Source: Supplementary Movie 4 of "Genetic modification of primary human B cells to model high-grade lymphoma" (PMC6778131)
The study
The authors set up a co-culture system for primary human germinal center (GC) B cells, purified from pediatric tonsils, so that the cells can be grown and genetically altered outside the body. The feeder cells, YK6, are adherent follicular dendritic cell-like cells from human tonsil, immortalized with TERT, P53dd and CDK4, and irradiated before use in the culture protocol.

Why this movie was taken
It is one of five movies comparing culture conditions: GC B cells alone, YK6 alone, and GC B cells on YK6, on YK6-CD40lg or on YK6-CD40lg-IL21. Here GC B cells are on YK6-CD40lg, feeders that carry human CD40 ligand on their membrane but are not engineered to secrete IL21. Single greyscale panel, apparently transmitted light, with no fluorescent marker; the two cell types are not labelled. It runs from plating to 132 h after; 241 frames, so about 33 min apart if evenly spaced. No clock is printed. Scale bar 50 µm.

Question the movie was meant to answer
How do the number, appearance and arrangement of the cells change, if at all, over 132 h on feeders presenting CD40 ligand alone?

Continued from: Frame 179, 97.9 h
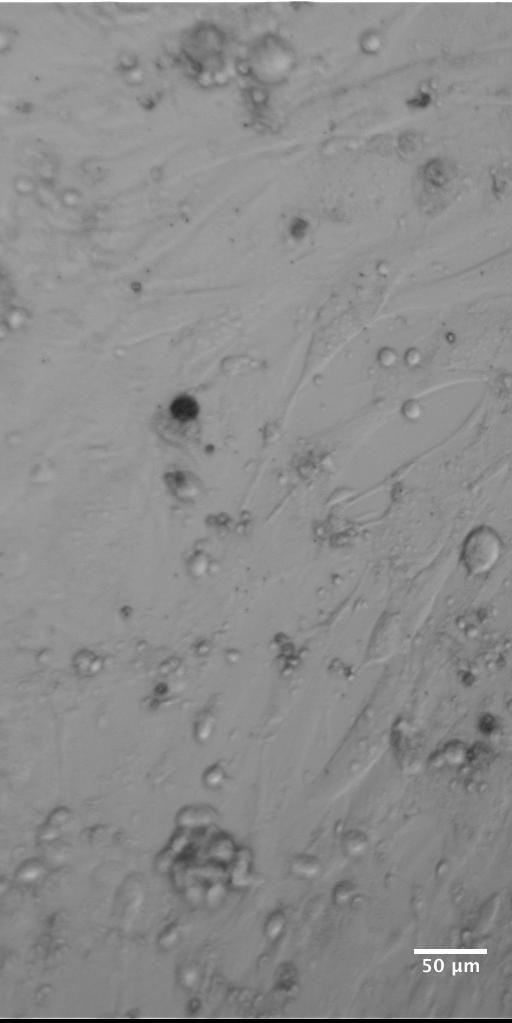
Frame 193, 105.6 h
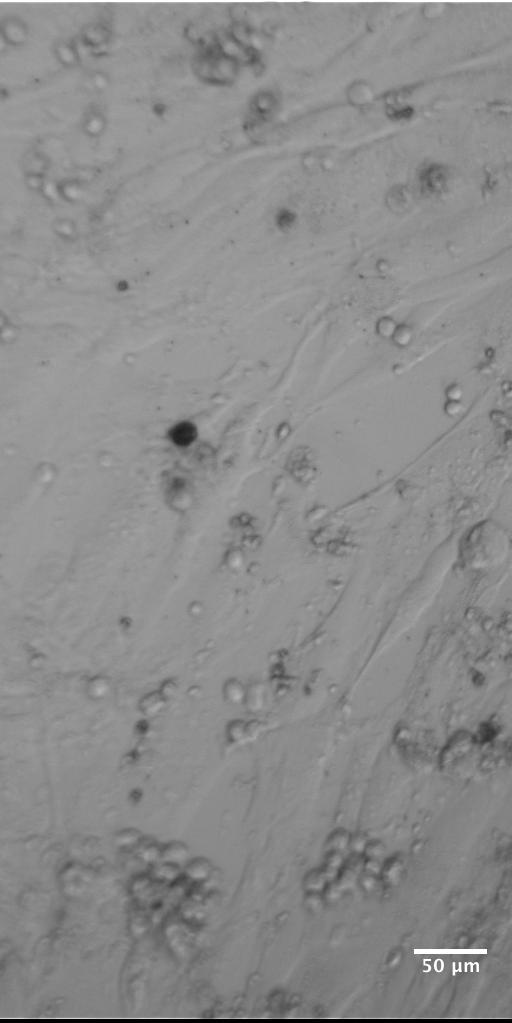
The B cells are growing in number as well as gathering. The smooth third cell below the first daughters enlarges to about 15 µm while still single at 105.0 h; at 105.6 h two touching cells of about 10–11 µm lie near its last position. No other blast was close enough on the open ground to mimic this, so a further mitosis is by far the likeliest reading. The first pair stays together and both cells have enlarged, as cells preparing for another cycle would.

The second large cluster, by contrast, is built mainly by recruitment. At 98.5 h the large aggregate sends out a chain of about five cells toward three or four scattered blasts; by 99.0 h the chain is gone from the aggregate and about seven cells are clustered where the scattered blasts lay, so transfer probably supplied much of this group. The cluster takes in nearby blasts by about 102 h, stretches into a chain at 101.8–102.8 h and broadens to roughly fifteen by 104.5 h, with unstacking or division possibly adding to the later gain. Around 102.9 h two blasts, elongated as crawling lymphocytes are, leave the large aggregate's upper side. CD40 ligand is thus probably supporting survival with cycling in a motile population.

The rounded feeder never cleaves: after hours with a sharp rim it turns granular and irregular by 105.6 h, suggesting failed mitosis, deterioration or partial respreading.

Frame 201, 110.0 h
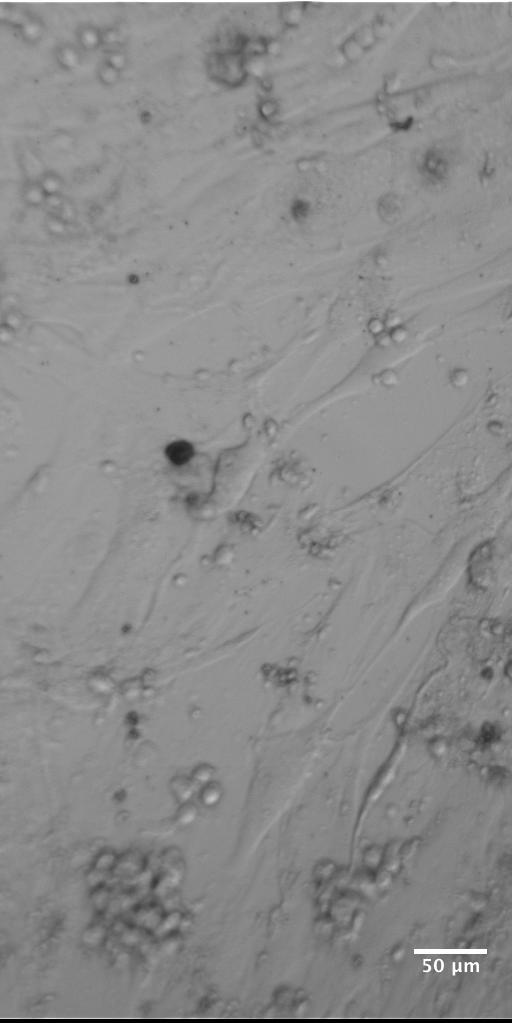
The first pair of daughters divides again, so at least one B-cell lineage is truly expanding. One of the two large cells becomes irregular at 107.8 h and is replaced by two small cells at 108.4 h, making a trio in place; the other stays large until 109.5 h and is itself two small cells at 110.0 h, giving a quartet. No cell is seen arriving. Counted from their birth at 85.8 h, the cycles last about 22.6 and 24 h. The second daughter pair separates by 107.3 h; one cell stays put, while the other is lost from view and may be the single blast lying below the quartet from 108.9 h.

Elsewhere this interval brings motility and recruitment. Four smooth blasts that began as two singles and a touching pair close into one group by 106.2 h. They then travel roughly 60 µm toward the large aggregate, alternately rounding and stretching, and by 110.0 h lie beside it without having fused. Nearby dark spheres barely move, so crawling and mutual adhesion explain the shift better than a moving feeder.

A feeder draws into a sharp-edged spindle by 108.3 h, its tip meeting the smaller of the two large clusters, which later opens around that contact. Crawling along the feeder or local pulling could explain this; such contact would keep CD40 ligand within reach.

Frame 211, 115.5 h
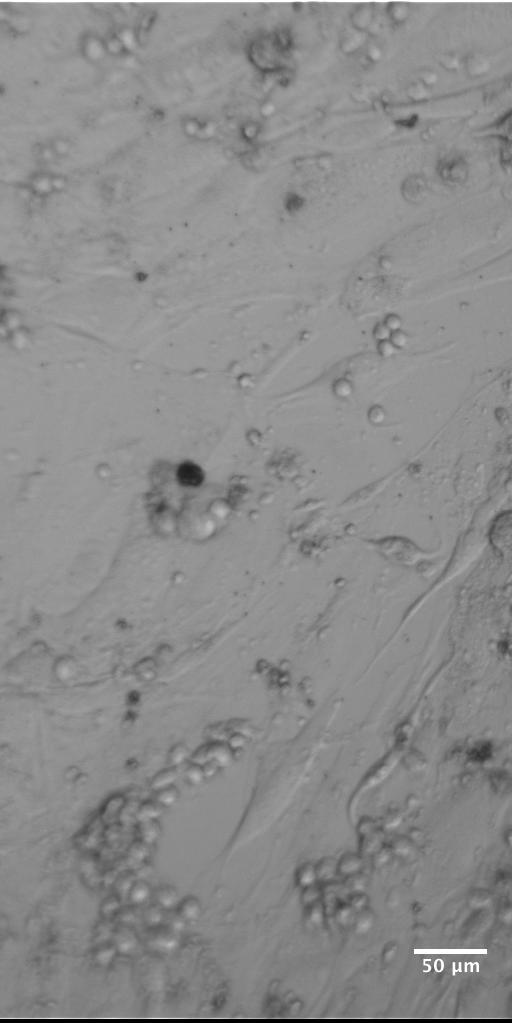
The activated-looking B cells are exchanging partners, so aggregation is reversible rather than a steady build-up. The travelling group of four or five blasts is absorbed into the large aggregate by 111.7 h. The aggregate pushes out a lobe at 112.8 h, and by 113.9 h a packet of about half a dozen cells lies detached. This moves farther off by 114.4 h, then is reconnected at 115.5 h by a chain of blasts, stretching the aggregate into a crescent. Crawling against breakable LFA-1/ICAM-1 contacts probably explains this, and may return buried cells to feeder-bound CD40 ligand. More cells are visible, but unstacking inflates the count and no division is resolved.

The feeder beside the dark body withdraws its processes, becomes a smooth oval by 112.8 h, and is lobed and blistered at 115.5 h. Death by blebbing or failed mitosis fits better than clean division. Another feeder appears as a spindle by 112.8 h and persists, so stromal loss is not uniform.

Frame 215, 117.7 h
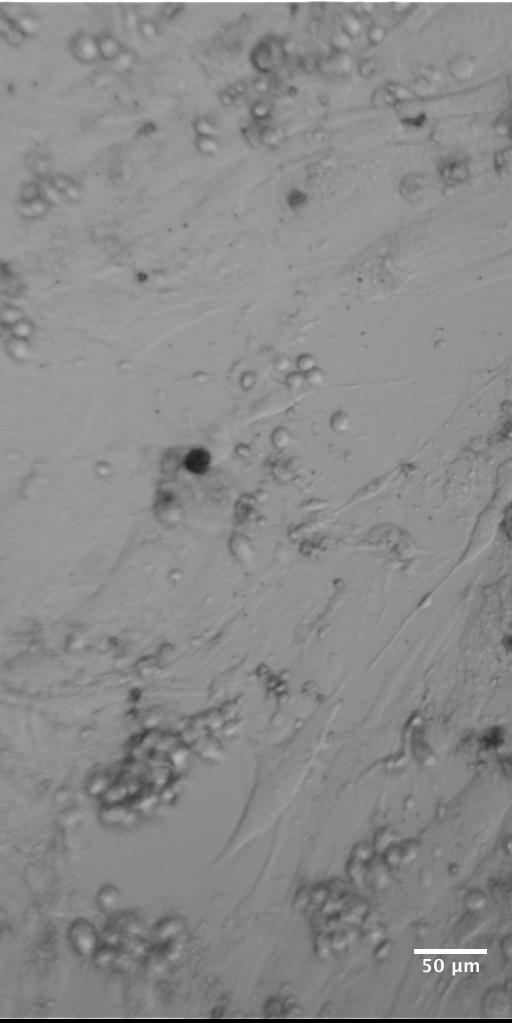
The B-cell aggregate breaks apart faster than it formed, so its blasts are motile and their mutual adhesion is easily reversed. By 116.0 h about a dozen cells have parted from the lower end of the crescent, and by 117.7 h roughly 45 µm of open ground separates them. The upper chain bunches, detaches, and twice reconnects to the main mass as that mass crawls toward it. The spread feeder between the clusters and the nearby dark spheres hardly move, which favours traction by the B cells themselves over transport by stroma. Above the dark body, a quartet also travels about 60 µm without gaining cells. One unusually large cell in the lower cluster could be a growing blast or two overlapping cells; no division is resolved.

The blistered feeder beside the dark body merges into one smooth swelling by 116.0 h, then fades to a pale ghost. Membrane rupture after blebbing fits, strengthening the case for death, though flattening could also lower contrast. The spindle feeder touching the smaller cluster withdraws its long process by 116.0 h, yet those B cells stay together.

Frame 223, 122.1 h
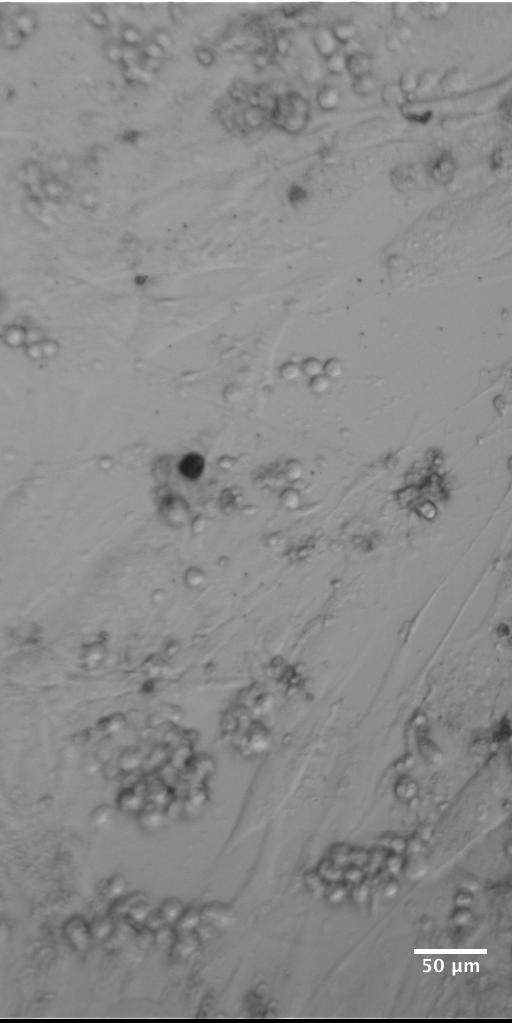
The blasts keep cycling between cohesion and separation, so fragmentation is not a one-way loss of adhesion. By 119.9 h a packet of about half a dozen cells parts from the upper end of the main aggregate. It rejoins by 120.5 h, helps form an elongated mass at 121.5 h, and by 122.1 h a similar packet is free again while the remainder rounds up. Intermittent crawling against weak mutual adhesion explains this. The cluster beneath stretches to roughly 100 µm as its cells unstack, exposing more of them without proving division.

A likely division does appear below the remains beside the dark body: one blast about 14 µm across is single through 119.3 h, two touching cells of about 11 µm take its place at 119.9 h, and they crawl apart by 121.0 h. The quartet above the dark body rearranges but still has four cells.

Near the top, a round cell about 25 µm across moves roughly 45 µm with small cells attached; a macrophage, detached feeder or giant blast is possible.

At 121.0 h a dark, lobed clump with radiating strands appears where a faint, flat, granular cell lay half an hour earlier, and it persists. The loss of the flat cell and the anchoring strands favour abrupt feeder collapse over floating debris settling there.

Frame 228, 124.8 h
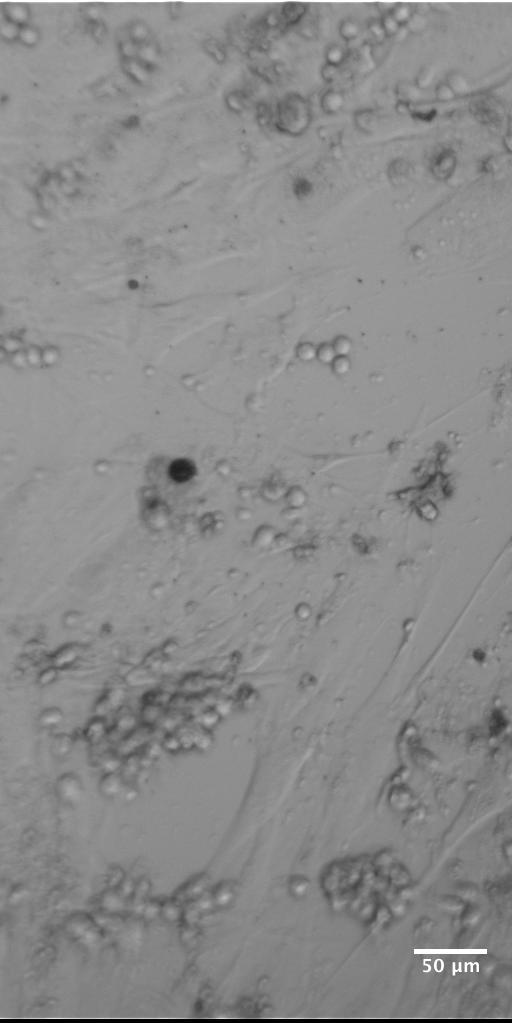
The blasts are crawling as a connected chain and can pull on what they touch, which supports traction by B cells over transport by stroma. The free packet rejoins the main aggregate by 122.7 h, and by 123.2 h a nearly single-file line reaches a small dark clump, probably dead cells or debris. The line then shortens and thickens. Between 123.2 and 124.3 h, part of the clump moves roughly 25 µm toward the aggregate while another part stays put. By 124.8 h the chain and main mass have merged into a broad, elongated aggregate. Actomyosin contraction and crawling, coupled through adhesion, would explain this.

The neighbouring cluster loosens at 123.2 h and rounds up by 124.8 h to about 60 µm, leaving one smooth blast beside it. The quartet moves about 15–20 µm and remains four, so motility continues without resolved division.

Near the top, the large round body stays while many of its attached small cells disperse, so that association is reversible; its identity remains uncertain.

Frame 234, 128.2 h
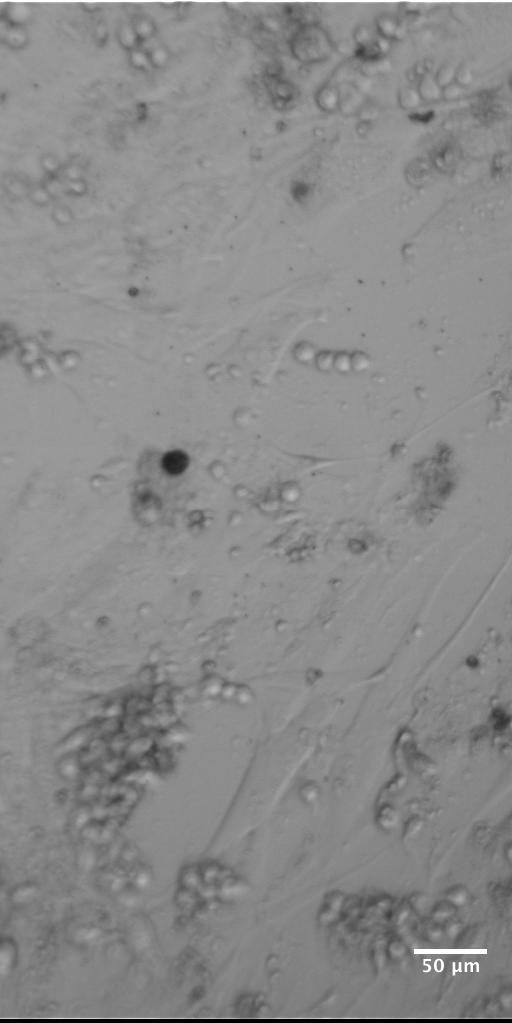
The B-cell aggregate keeps its cohesion while turning along the border of a smooth patch, probably bare substrate, as though held to feeder surface. It lies oblique across the patch's upper side until 126.0 h, compacts by 127.0 h, then stretches to about 120 µm down the flank by 128.2 h. No blast crosses the middle, and the curved feeder edge opposite stays put, so B-cell crawling with preferential adhesion to stroma is likelier than stromal transport. That would keep outer cells in reach of CD40 ligand. Three or four blasts trail behind in a separate row.

Recruitment and splitting continue elsewhere: the lower chain divides into two clumps by 126.0 h, while the neighbouring compact cluster absorbs its satellite and meets another group by 128.2 h. The quartet gaps, then lines up, still four. No division is resolved.

The dark lobed clump loses its branches and turns granular by 127.0 h, fitting a disintegrating dead cell better than inert debris, though defocus may contribute.

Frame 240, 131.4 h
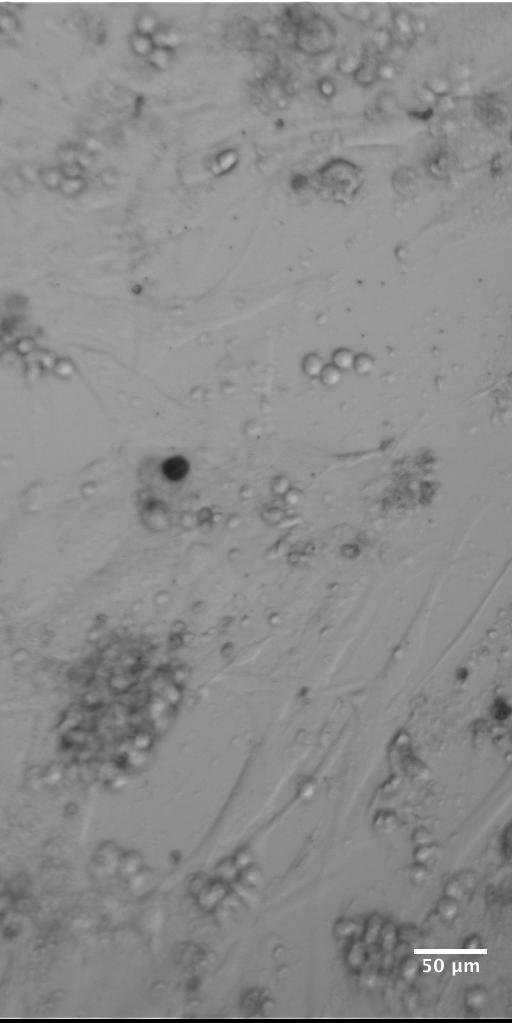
The B-cell aggregate keeps remodelling by losing and regaining cells at its edge. It absorbs a few blasts along its outer flank around 129.2 h, while two or three pinch off below by 129.8 h. At 130.9 h a near single-file chain curves along the smooth patch's lower border, not across it. By 131.4 h the main mass has contracted upward, leaving about five cells behind. Adhesion to feeder surface still fits, although its withdrawal exposes smooth ground, so it may have partly covered the patch. The quartet only rearranges and is still four, its cells now larger than when they were born.

A ruffled, granular cell about 30 µm wide appears beside a dark sphere by 129.8 h and persists, with a thin process nearby. Abrupt feeder retraction with blebbing is plausible; settling of a detached cell is the alternative.

Near the end of the recording, feeders with CD40 ligand but no engineered IL21 still carry motile, blast-like B cells in clusters of up to several dozen. Merging explains much of the cluster size, but the isolated cells that could be followed have also multiplied, one becoming four since 85.8 h. Prolonged survival with slow, roughly daily division of a subset is therefore a better description than survival alone.

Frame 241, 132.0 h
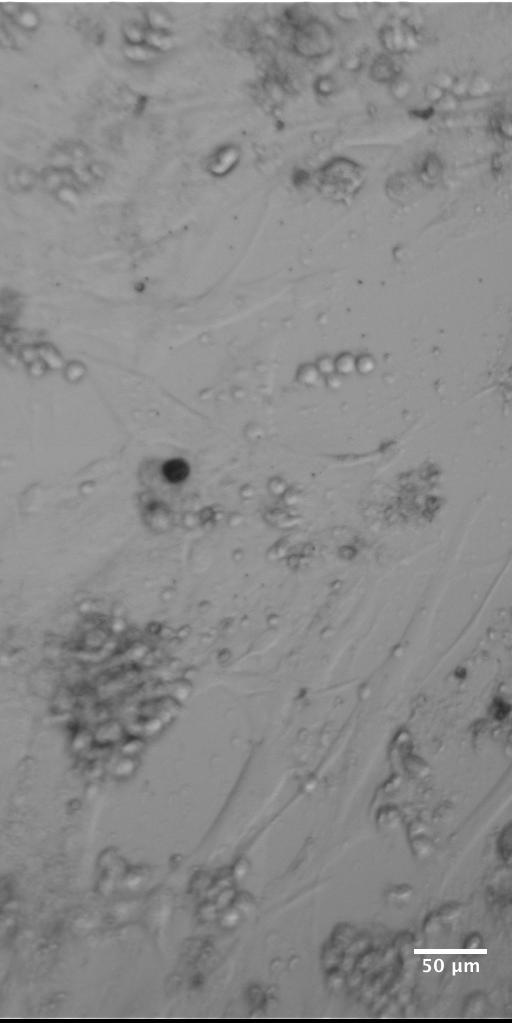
The traced B-cell lineage appears to be entering a third division. One of the quartet, still a single large cell at 131.4 h, is replaced at 132.0 h by two smaller cells: one now within the row of four, the other the small fifth outline beneath it. The remaining three keep their size, and no fifth cell lay beside them before, so division is more likely than an overlapped cell emerging, though it rests on the final frame alone. It would come about 22 to 24 h after that cell's own birth, matching the previous cycle.

The other blasts are still motile and mutually adhesive. Within about half an hour, the row at the main aggregate's lower flank is no longer separate and the mass tapers to a blunt tip, so those cells have probably crawled back in. Its outer flank still follows the smooth patch without crossing it, consistent with a preference for feeder surface. The cells left behind below draw out but do not rejoin, while the lowest cluster rounds up.

The dark sphere, the ruffled cell and the long feeder processes barely change, so B-cell crawling explains this better than stromal movement. Overall, feeders with CD40 ligand but no engineered IL21 support a surviving, clustering and slowly dividing fraction, with probable death of many of the plated cells.

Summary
Germinal center B cells die readily unless helper signals rescue them; here the feeders offer stromal contact and membrane-bound CD40 ligand. At 0 h, many small round cells lie scattered. By 16.5 h they have collected along feeders, and by 39.6 h few smooth, separate cells remain among irregular clumps; death is likely, although defocus and cell displacement contribute. Larger, smooth, blast-like cells of about 14–15 µm can be picked out from about 33 h, group by 46 h, gather by 80 h and fuse into a cluster of at least twenty by 97.9 h. Isolated blasts are replaced by pairs at 83.0, 85.8, 105.6 and 119.9 h. The 85.8 h pair divides again at 108.4 and 110.0 h to make a quartet, and one of those probably at 132.0 h, so this lineage cycles about every 22–24 h. Clusters split, chain and merge repeatedly, probably through crawling and reversible LFA-1/ICAM-1 adhesion. By 132 h the largest is roughly 100 by 130 µm, with others across the field. Meanwhile feeders round up: at least one seems to cleave and respread (33.5 h), while others stay round for hours, blister or deteriorate.

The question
The movie answers much of it. Appearance and arrangement change clearly: small scattered cells (0 h) become sparse, irregular clumps (39.6 h), then larger, smooth, motile blasts in compact clusters (93.5, 117.7, 132 h). Healthy-looking cells fall early, then blasts rise from roughly ten visible at 53.4 h to about forty at 86.9 h and on the order of a hundred or more at 132 h, by eye. Traced divisions show that proliferation contributes; entry into the field, unstacking and growth of small cells also may. Stacking prevents a final count, so growth beyond the starting number is unproven. The companion movies, one field each, place this between extremes. B cells alone stay scattered, shrink and darken. On feeders without CD40 ligand they clump, but no large groups of smooth blasts are seen at 132 h. With CD40 ligand plus IL21, blasts nearly fill the field. CD40 ligand therefore appears to permit blast emergence and modest expansion, and IL21 to amplify it. In another human B-cell culture, which also contained IL4 and BAFF, CD40 ligand was likewise critical for viability and proliferation while IL21 had subtler effects (PMC12304294), so the size of the IL21 effect may depend on the system.

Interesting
First, blasts expand only after an apparent loss of cells, from a minority already visible at 33–46 h. A fitter subset, or contaminating naive or memory B cells, may outgrow the rest. Confidence is high that some blasts divide about daily, low for their origin. Sort and dye-label B-cell subsets, then track lineage, division and caspase activity with and without IL21, to learn whether IL21 shortens the cycle or saves more founders.

Second, clusters exchange cells within an hour or so, and one follows a smooth patch's edge without crossing it (128.2–132 h). Splitting may return buried cells to CD40 ligand, with feeder surface guiding them. Confidence is high for exchange, low for guidance. Use fluorescent feeders, LFA-1 blockade, and patterned substrates with or without CD40 ligand.

Third, feeders round and sometimes cleave, while one stays round for seven hours and then writhes flat (38–46 h) and another blisters and fades to a ghost (112.8–117.7 h). The movie of feeders alone also shows prolonged rounding and a paired form, so B cells are not required. Checkpoint-weakened feeders may complete some mitoses and fail others; whether those filmed were irradiated is not known from the movie. Confidence is high for rounding without B cells, moderate for division, low for mitotic failure. Image histone-labelled feeders with a death dye, irradiated and unirradiated, without B cells.

